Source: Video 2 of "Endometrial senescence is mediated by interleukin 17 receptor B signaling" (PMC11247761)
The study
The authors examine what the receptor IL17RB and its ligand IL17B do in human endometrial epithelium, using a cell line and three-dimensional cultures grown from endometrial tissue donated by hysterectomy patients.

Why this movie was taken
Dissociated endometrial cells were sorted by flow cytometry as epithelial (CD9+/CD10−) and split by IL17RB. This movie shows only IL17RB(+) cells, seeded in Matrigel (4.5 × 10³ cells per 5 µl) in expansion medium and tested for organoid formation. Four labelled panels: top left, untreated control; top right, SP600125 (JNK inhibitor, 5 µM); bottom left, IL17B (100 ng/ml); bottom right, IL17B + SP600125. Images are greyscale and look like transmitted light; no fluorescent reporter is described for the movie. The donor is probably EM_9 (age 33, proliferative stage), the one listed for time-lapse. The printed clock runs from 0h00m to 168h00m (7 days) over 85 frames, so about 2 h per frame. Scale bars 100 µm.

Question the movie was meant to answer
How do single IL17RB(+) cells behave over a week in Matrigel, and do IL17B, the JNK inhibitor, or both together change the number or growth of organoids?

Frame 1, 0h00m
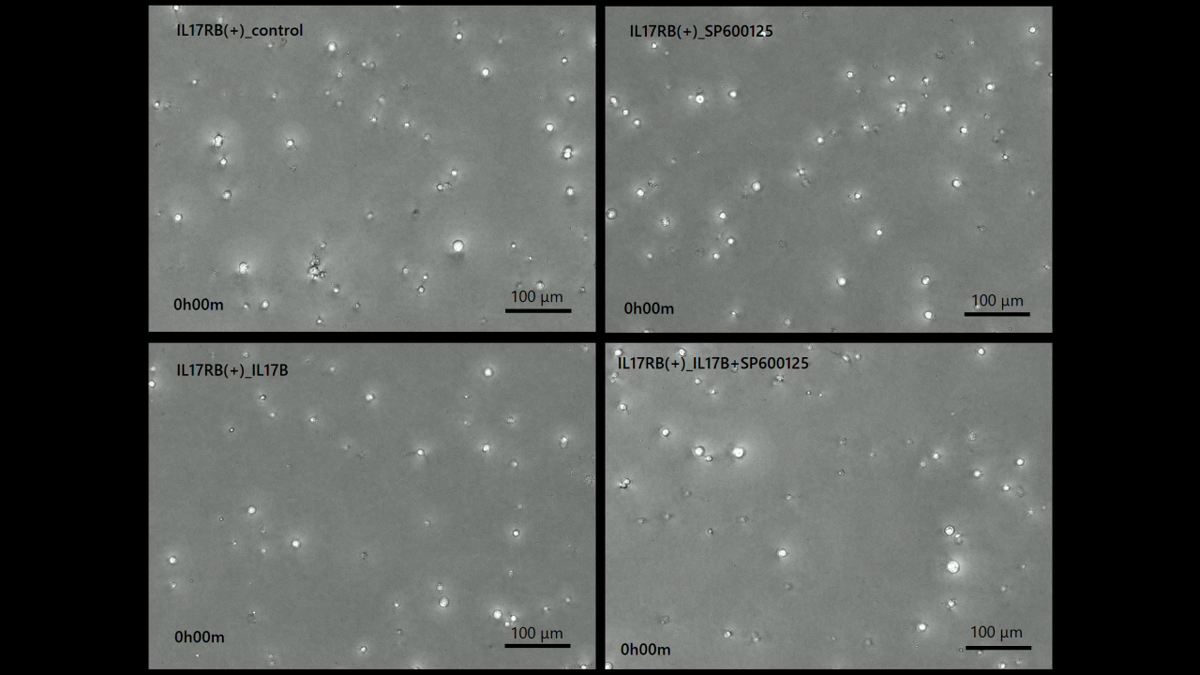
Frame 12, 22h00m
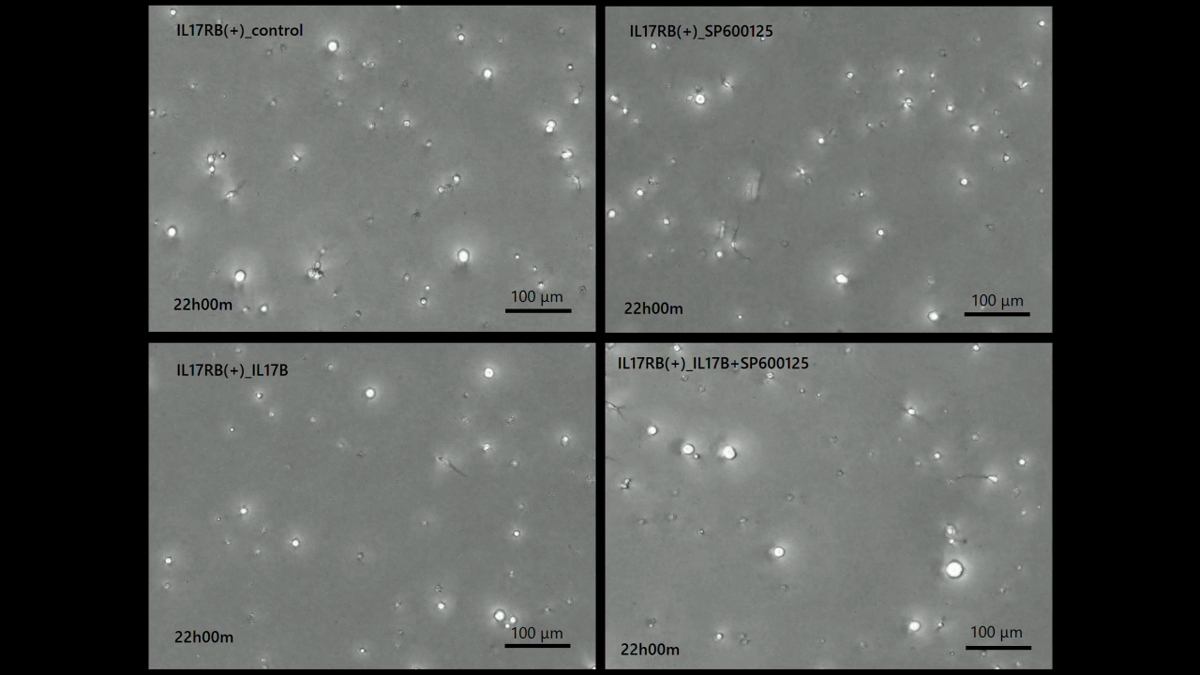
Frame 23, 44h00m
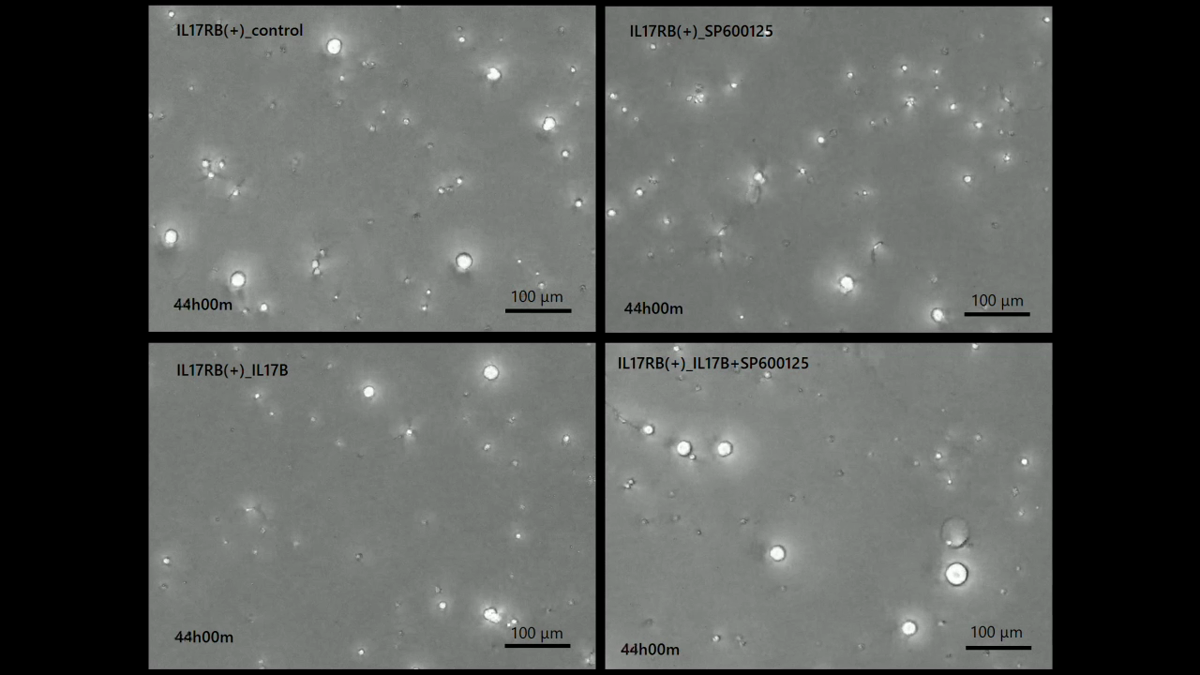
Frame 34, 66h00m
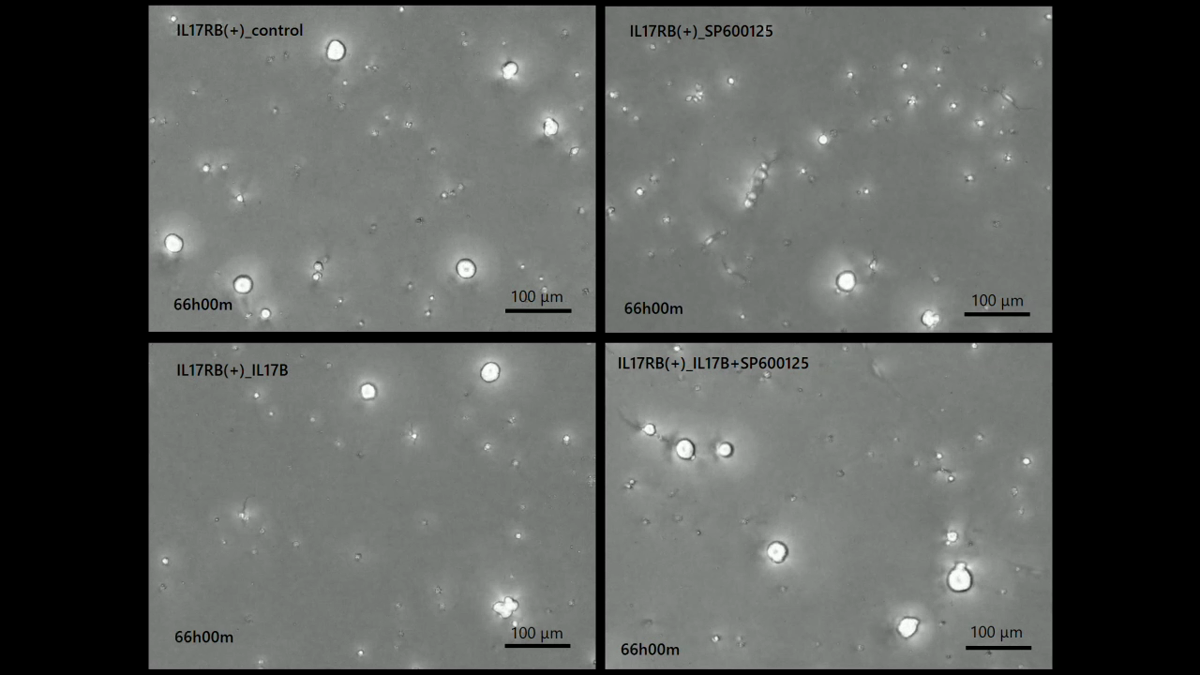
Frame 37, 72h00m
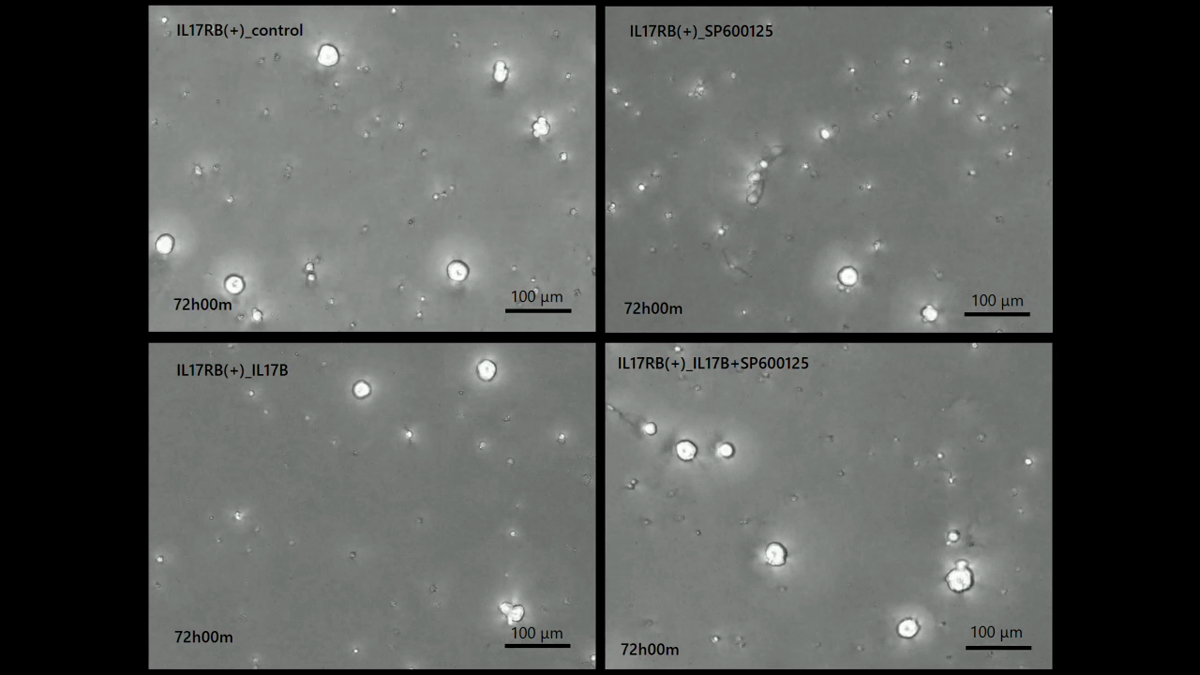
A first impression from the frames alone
One small body inflates into a thin-walled vesicle twice, collapses twice and survives. Seen: it swells to about 23 µm by 16 h, shrinks by 20-22 h, re-inflates to about 48 µm at 46 h, and within 2 h is again a small bright body that remains compact; the body is still followed to 168 h. Inference: pump-and-leak cycling of a one- to few-cell cyst, or giant-vacuole or osmotic swelling of a single cell. Dying cells usually do not re-inflate and persist. Fast collapse with slow filling resembles the inflation-rupture oscillations known in other cysts, but here no epithelial wall is resolved. It occurs far earlier than any lumen in the large founders.

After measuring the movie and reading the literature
Tiny cell body balloons, deflates and persists
In one gel culture of human womb-lining cells, one cell-sized body slowly ballooned to about 48 micrometres, shrank back to near cell size within two hours, and stayed compact and able to shift position over the next five days.

First, what is missing: there is no membrane, nuclear or viability stain, and one picture every two hours. The mechanism is therefore untested, and the case rests on one body.

That body sits beside the largest founder in the IL17B+SP600125 panel. It starts at 15 µm, about cell size, and becomes a round, dark-rimmed sphere of 23 µm by 14-18 h. At 20-22 h it turns granular and its bright core shrinks. However, a poor fit still gives 21.5 µm there, and a 24-26 µm outline is back by 24-26 h, so this may not be a full collapse. It then enlarges, unevenly at first, to about 48-51 µm at 46 h. At 48 h there is a compact body of about 20-23 µm at the same centre. So one collapse of two claimed is clear.

No field-wide image change explains that step. The debris and neighbouring cells remain, so replacement by another cell is unlikely but possible. The body is followed to 168 h. It changes shape and its distance from a fixed speck rises from 23 µm at 104 h to 54 µm at 122 h, without net growth. This suggests a living body; it does not prove it.

In eight distinct panels I saw two thin-walled bodies by eye. This one recovered. The other, in the IL17RB(-) control, swelled from 18.6 to 53.5 µm and became a lasting ghost after 70-72 h, at the time of a field jump. Inflation is thus not confined to the drug combination. My automated surveys could not provide a proper count.

The best reading is reversible fluid inflation of a one- to few-cell body, but a micro-lumen and a giant vacuole cannot be separated. Small pancreas organoids inflate, collapse suddenly and refill (PMC7903752). The medium lists 10 µM SB202190, which vacuolates many cells, and vacuoles from its relative SB203580 reverse on washout. Against my reading, the outline is fan-like and out of round at 28-42 h, and an SP600125 cell flattens before rounded cells appear. Spreading and rounding therefore remains a live rival; the attempt to separate the two by shape fit failed.

The source paper shows endpoint images and counts only. What is new is small: one early, very small endometrial instance of a known behaviour. Minute-scale imaging with membrane, nuclear and viability dyes, with and without SB202190, would decide it.

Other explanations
1) Ballooning of a dying cell (about 10%). For: thin pale sphere; no viability dye. Against: it regains a compact bright form, changes shape and shifts about 30 µm. Comparison, n = 1: the IL17RB(-) control body swells 18.6 to 53.5 µm over 66 h, loses rim contrast between 70 and 72 h (score 16.6 to 4.9) and stays a pale ghost to 106 h. A field jump at that time may have triggered it.
2) Cell spreading, then rounding up (about 15%). For: a round body in the SP600125 panel becomes a flat pale patch and rounded cells appear at 42-46 h; our body is fan-shaped at 28-42 h. Against: closed near-circular rim at 12-18 h and 44-46 h (1.05-1.14). My shape fit of the SP patch failed (radius hit the search limit), so this contrast is visual only.
3) Sphere lost and a different cell in place at 48 h (about 8%). For: 2 h gap, migrating cells nearby. Against: centres agree to 2 px, no neighbour missing.
4) Refocus, stage shift or splice (about 2%): not supported by a check.
5) Drug effect: not testable with one body.

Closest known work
Nearest: PMC7903752 (opened in passages). Organoids inflate, suddenly collapse to about initial size and expand again; a size oscillation lasts 30 min-2 h, more often in small organoids. Same: filling, abrupt collapse, survival. Differs: mouse pancreas, multicellular, walls resolved, no events in the first 80 h of the segmented data. What is left as new: one instance in primary human endometrial culture, starting at about 15 µm and before 48 h.
PMC10803372 (opened in passages): SB203580 and SB202190 inhibit PIKfyve; SB203580 vacuoles reverse on washout. Differs: cell lines, 50 µM, many vacuoles per cell.
PMC3154272 (opened in passages): 5 µM SB202190 vacuolates some cell lines and primary cells; no inflated spheres in the passages read.
Abstract only: PMC8664257 (Hydra inflation cycles), PMC9944300 (endothelial giant vacuoles).

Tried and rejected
Free-tracking ring fit drifted off after 18 h; replaced by seeded fits with an empty-field null, which depend on seeds placed by eye. Three ring surveys gave no usable count: too permissive, no output, found the IL17RB(-) body but missed the target. Counts are therefore by eye. Shape fit of the SP600125 patch is invalid. Ghost ring diameters after 72 h are unreliable. The first crop was off target and one SP600125 crop missed most of the patch; both redone.

